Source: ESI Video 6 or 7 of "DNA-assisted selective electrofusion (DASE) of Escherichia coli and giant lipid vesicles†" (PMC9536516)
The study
The authors make giant spheroplasts from E. coli HST08 (outer membrane and cell wall stripped, then grown in penicillin G) and mix them with giant DOPC lipid vesicles. They compare ways of bringing the two together before a brief DC electric pulse intended to merge membranes: an AC field, or two kinds of cholesterol-anchored DNA constructs, Linkers and Zippers.

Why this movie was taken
It is an example of the Linker condition (printed label L-DASE). Spheroplasts and vesicles carry complementary DNA Linkers and were incubated together for 2 hours; no AC field is used. The DC pulse is 50 µs, 600 V/mm; its exact moment in this clip is uncertain, probably at or just after 0 s. Red: FM4-64, spheroplast cytoplasmic membrane. Blue: SYTO41, spheroplast nucleoid. Green: TopFluor cholesterol, vesicle membrane. Single-panel spinning-disk confocal view, probably 100× objective. Printed clock 0.00 to 6.12 s, 19 frames, about 0.34 s apart. Scale bar 5 µm.

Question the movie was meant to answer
What happens to the membranes and the nucleoid stain of spheroplasts and neighbouring vesicles around a DC pulse, and which objects are affected?

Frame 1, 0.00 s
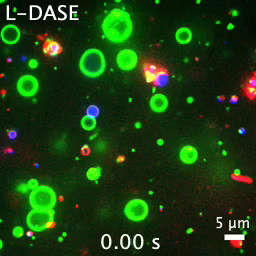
The field mixes giant E. coli spheroplasts, bounded only by their cytoplasmic membrane, with DOPC vesicles. Without a wall, and with penicillin G blocking its rebuilding, the spheroplasts have rounded up. Cholesterol anchors hold the DNA Linkers in both membranes, and pairing of complementary strands should tether them, but hydration repulsion normally keeps tethered bilayers from merging. The DC pulse tests whether contact plus electroporation overcomes that barrier. By the usual estimate for a fully charged sphere, 600 V/mm puts roughly 1.3 V or more across membranes this size, enough to open pores, so lysis competes with fusion.

One pair is well placed: a spheroplast about 2.8 µm wide, filled with SYTO41, touches a slightly larger vesicle of about 3.2 µm. Both remain round and SYTO41 stays on the spheroplast side, so their interiors look separate. The spheroplast's FM4-64 rim already carries a thin ring of TopFluor cholesterol, which FM4-64 alone does not explain, since the brighter-stained rod shows almost none. Some TopFluor cholesterol has probably exchanged during the 2 h incubation, without fusion.

Another SYTO41-filled body sits against an FM4-64-rich clump containing TopFluor patches, probably aggregated or damaged membranes with adhering vesicle lipid. One large oval vesicle has a weak SYTO41 signal in its lumen, perhaps leaked dye, so such signal alone does not mark a new fusion. The rod apparently never converted. Most large vesicles have no spheroplast partner, so tethering is sparse. No pulse damage is obvious, and this is probably the state before the pulse.

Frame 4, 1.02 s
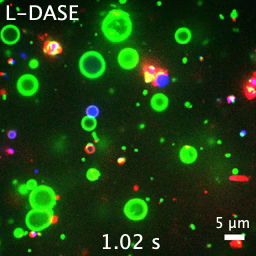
The linked membranes stay tethered but unmerged through this first second, and the visible movement is mostly thermal. The SYTO41-filled spheroplast and its partner vesicle shift by less than a micrometre and remain in contact, as expected if DNA Linkers hold them, though simple adhesion would look the same. Both keep their size and outline. The faint TopFluor ring already present on the spheroplast does not brighten, and SYTO41 stays confined to the spheroplast, so there is no sign of new lipid or content mixing.

The large oval vesicle becomes rounder, elongates slightly, then rounds again. That back-and-forth suggests a slack membrane undulating rather than a response to the field. Small vesicles diffuse freely, while the aggregate and its SYTO41-filled body hold their form.

No large spheroplast or vesicle bursts. Either the pulse has not fired, or its effects were sublethal: visible pores in phosphatidylcholine vesicles typically reseal in about 50 ms (PMC8188222), and DNA-bound SYTO41 could remain inside a briefly porated spheroplast.

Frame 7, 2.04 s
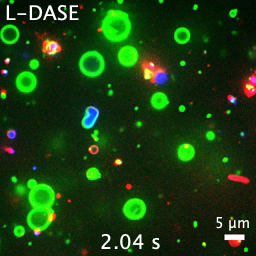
The tethered spheroplast and vesicle have fused, with their membranes and interiors joining in under 0.34 s. They were still two spheres with a boundary at 1.70 s, but by 2.04 s they form one bean-shaped compartment without a complete partition. SYTO41 fills both lobes; bulky nucleoid DNA would diffuse slowly, so flow through the widening neck probably carried stained material across, though SYTO41 could have moved without its DNA.

The membranes are continuous but not yet blended. TopFluor cholesterol has risen on the former spheroplast, yet is still weaker at its far end than on the vesicle lobe, while FM4-64 keeps the opposite gradient. That is what lateral diffusion from two sources looks like partway through. A TopFluor-bright fold already projects inward at the notch, on one side of the old contact. Joining two spheres leaves more membrane than one sphere of their combined volume needs, which favours this slack, folded shape.

The pulse probably fired in this interval. Other clips from this study also change abruptly between 1.70 and 2.04 s, or slightly earlier, with vesicles deforming or taking up dye together. Here the aggregate's SYTO41-filled body looks smaller and dimmer, its FM4-64 clump fades, and several vesicles show a different section at once, so the sample probably moved slightly along the optical axis, although some leakage from that body cannot be excluded. No other large pair merges, so fusion was selective for this closely apposed one.

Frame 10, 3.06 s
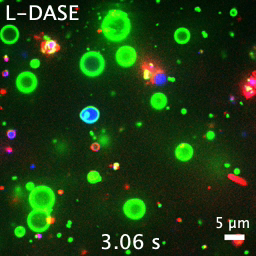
The fused spheroplast–vesicle hybrid is now relaxing toward a sphere and blending its membranes, with its surplus membrane inside. The bean is already compact by 2.38 s and TopFluor cholesterol is nearly even around it, whereas FM4-64 is still richer on the side that came from the spheroplast. The bright fold at the notch becomes a patch joined to the rim at 2.72 s, and by 3.06 s a rounded, membrane-rich inclusion almost 2 µm across lies just inside a smooth oval outline.

Bending stiffness and membrane tension favour rounding, while the enclosed volume cannot use all the membrane. By a rough estimate, merging the two original spheres leaves an excess comparable to the area of a 2 µm vesicle, so an inward bud could absorb it. The place where it arose suggests another route: in vesicle electrofusion several fusion necks can open across one contact, and as they join they trap contact-zone membrane as small internal vesicles (PMC11164401). Both routes fit. One section cannot show whether it has pinched off, or exclude a vesicle lying on the surface.

The hybrid keeps its SYTO41, so any fusion pores to the outside have probably resealed. The aggregate's SYTO41-filled body stays smaller and dimmer than before fusion but loses no more, and it and the large vesicles remain unfused.

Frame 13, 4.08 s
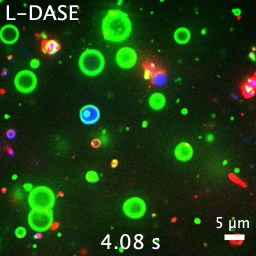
The fused hybrid has rounded further, and its inclusion now looks like an internal vesicle. The oval outline of 3.06 s is slightly angular at 3.40 s and nearly circular by 4.08 s, as expected when tension draws out slack. Its sectioned area also grows by roughly a fifth, with both axes lengthening rather than one gaining at the other's expense. Some other vesicles show larger sections over the same second, so the focal section has probably moved nearer their equators, although slight osmotic swelling of the hybrid is possible.

The inclusion is now a distinct ring, with SYTO41-stained content visible between it and the outer membrane. It is sharp in the same section as the hybrid's rim, which favours an enclosed vesicle over one on the surface, though a thin neck out of this section could still connect it. A pinched-off vesicle would lock away excess membrane and help keep the hybrid round.

FM4-64 is now spread thinly around the whole rim, so membrane from the spheroplast has mixed as well as the vesicle's TopFluor. SYTO41 remains inside, so there is no gross leakage. The two large touching TopFluor-stained vesicles slide into alignment but keep a partition, and the aggregate's SYTO41-filled body stays unfused. Contact alone is therefore not producing fusion.

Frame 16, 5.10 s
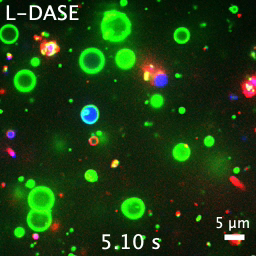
The hybrid has settled into a flexing, roughly spherical state about three seconds after fusion. It leans into an oval at 4.42 s and is nearly circular again at 4.76 and 5.10 s, so its membrane still has some slack for thermal motion or flow to deform. No new bud forms, and its section narrows only slightly, which a small focal shift could explain.

The inclusion moves outward. A gap separated it from the rim at 4.08 s, but from 4.42 s it lies close to the outer membrane, and by 5.10 s it is pressed against it, still bright and nearly as large. Contact with the rim makes a neck or adhesion to the outer membrane plausible, though an internal vesicle could also have drifted there.

SYTO41 still fills the hybrid, consistent with resealed membranes. The aggregate's SYTO41-filled body has regained much of its apparent size, as expected if the section is returning rather than the body having lost its contents for good. The partitioned vesicle pair and the unconverted rod remain as they were, so no second fusion or delayed lysis has followed.

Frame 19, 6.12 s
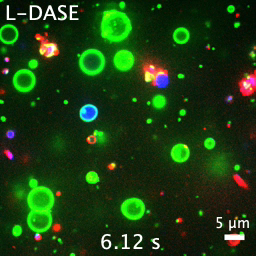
The fused hybrid survives to the end of the clip as one compartment, with a membrane that is still soft. Its outline leans into an oval at 5.44 s and is nearly round again by 6.12 s, so some slack remains, letting thermal motion or flow deform it. Its section narrows to about 4.0 µm; nearby the vesicle beside the aggregate now shows a filled cap instead of a ring, so a shift of section is likely, although a small loss of volume cannot be excluded.

The inclusion stays on the same side, clear at 5.44 and 5.78 s and reduced to a small patch at the rim by 6.12 s. This persistence favours a neck or adhesion over a freely drifting vesicle, with the fading probably due to tilting out of section.

SYTO41 still fills the hybrid about four seconds after fusion, so any pores leave no gross leak. Its rim carries strong TopFluor with thin, fairly even FM4-64, as expected after spheroplast lipid has been diluted into a larger shared membrane. The aggregate's SYTO41-filled body is back near its original size and brightness, so its earlier dimming was probably a change of section. That body, the partitioned vesicles and the rod remain unfused. One fusion without visible bursting fits pulse-driven merging of a tethered pair, but cannot prove the pulse or the Linkers caused it.

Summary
E. coli spheroplasts lack a wall, so their cytoplasmic membrane can touch a DOPC vesicle directly. Complementary DNA Linkers should tether the two, and a DC pulse can then open pores where the bilayers are close enough to join. From 0.00 to 1.70 s, one SYTO41-filled spheroplast, about 2.8 µm wide, stayed against a slightly larger vesicle with separate contents, although a faint TopFluor ring on it suggests some cholesterol had already exchanged. By 2.04 s they were one bean-shaped compartment. SYTO41 filled both lobes, while TopFluor and FM4-64 still formed opposite gradients along the joined membrane. TopFluor was nearly even by 2.38 s; FM4-64 took about two seconds to spread thinly around the rim. The hybrid rounded into an oval by 3.06 s and was nearly circular by 4.08 s, while a bright fold at the notch became a membrane-rich inclusion. Its sectioned width was about 4.0 to 4.5 µm, against about 3.8 µm predicted from the two starting volumes, so volume was not obviously lost, but a moving section prevents a stricter test. The hybrid kept SYTO41 to 6.12 s, flexing slightly, while the inclusion stayed on the same side.

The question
The movie answers this partly. The comparison of 1.70 with 2.04 s shows one tethered pair fusing, and 3.06 to 6.12 s shows the hybrid surviving without gross loss of SYTO41. Other clips from this study also change abruptly near 1.70 to 2.04 s, so the pulse probably fired then. Only this pair was clearly affected: the aggregate's SYTO41-filled body dimmed at 2.04 s but recovered by 6.12 s, as several vesicles changed section too, which suggests a small axial shift rather than lasting leakage. It, the large touching vesicles and the rod did not fuse, and no large spheroplast or vesicle was seen to burst. TopFluor and FM4-64 together support lipid mixing. SYTO41 spread does not prove that the nucleoid DNA itself moved. With no pulse marker or unlinked control here, the roles of pulse and Linkers are inferred.

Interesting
First, SYTO41 fills the hybrid without obvious dimming, although by volume the spheroplast contents should be diluted about 2.5-fold. The signal is at the display ceiling before and after fusion, so dilution or a moderate leak would be invisible. The nucleoid may have expanded, or free dye may have spread; confidence is low. A DNA-binding fluorescent protein and unsaturated intensity measurements would test this.

Second, the inclusion grows from the fold at the old contact. It may be an inward bud of surplus membrane, or contact-zone membrane trapped when several fusion necks joined, as described for vesicle electrofusion (PMC11164401). A gap parts it from the rim at 4.08 s, and later it lies against the rim. I am fairly confident it is membrane, but unsure it is internal or connected. Fast z-stacks, bleaching its TopFluor and an external impermeable dye would separate these possibilities.

Third, the two large touching vesicles keep their partition, although their contact axis is roughly parallel to that of the pair that fused and larger membranes should reach higher voltages. Vesicles presumably carry the same strand, so tight tethering may matter more than voltage. Confidence is moderate to low, from one example. Pulsing vesicles with matched or mismatched Linkers would test it.

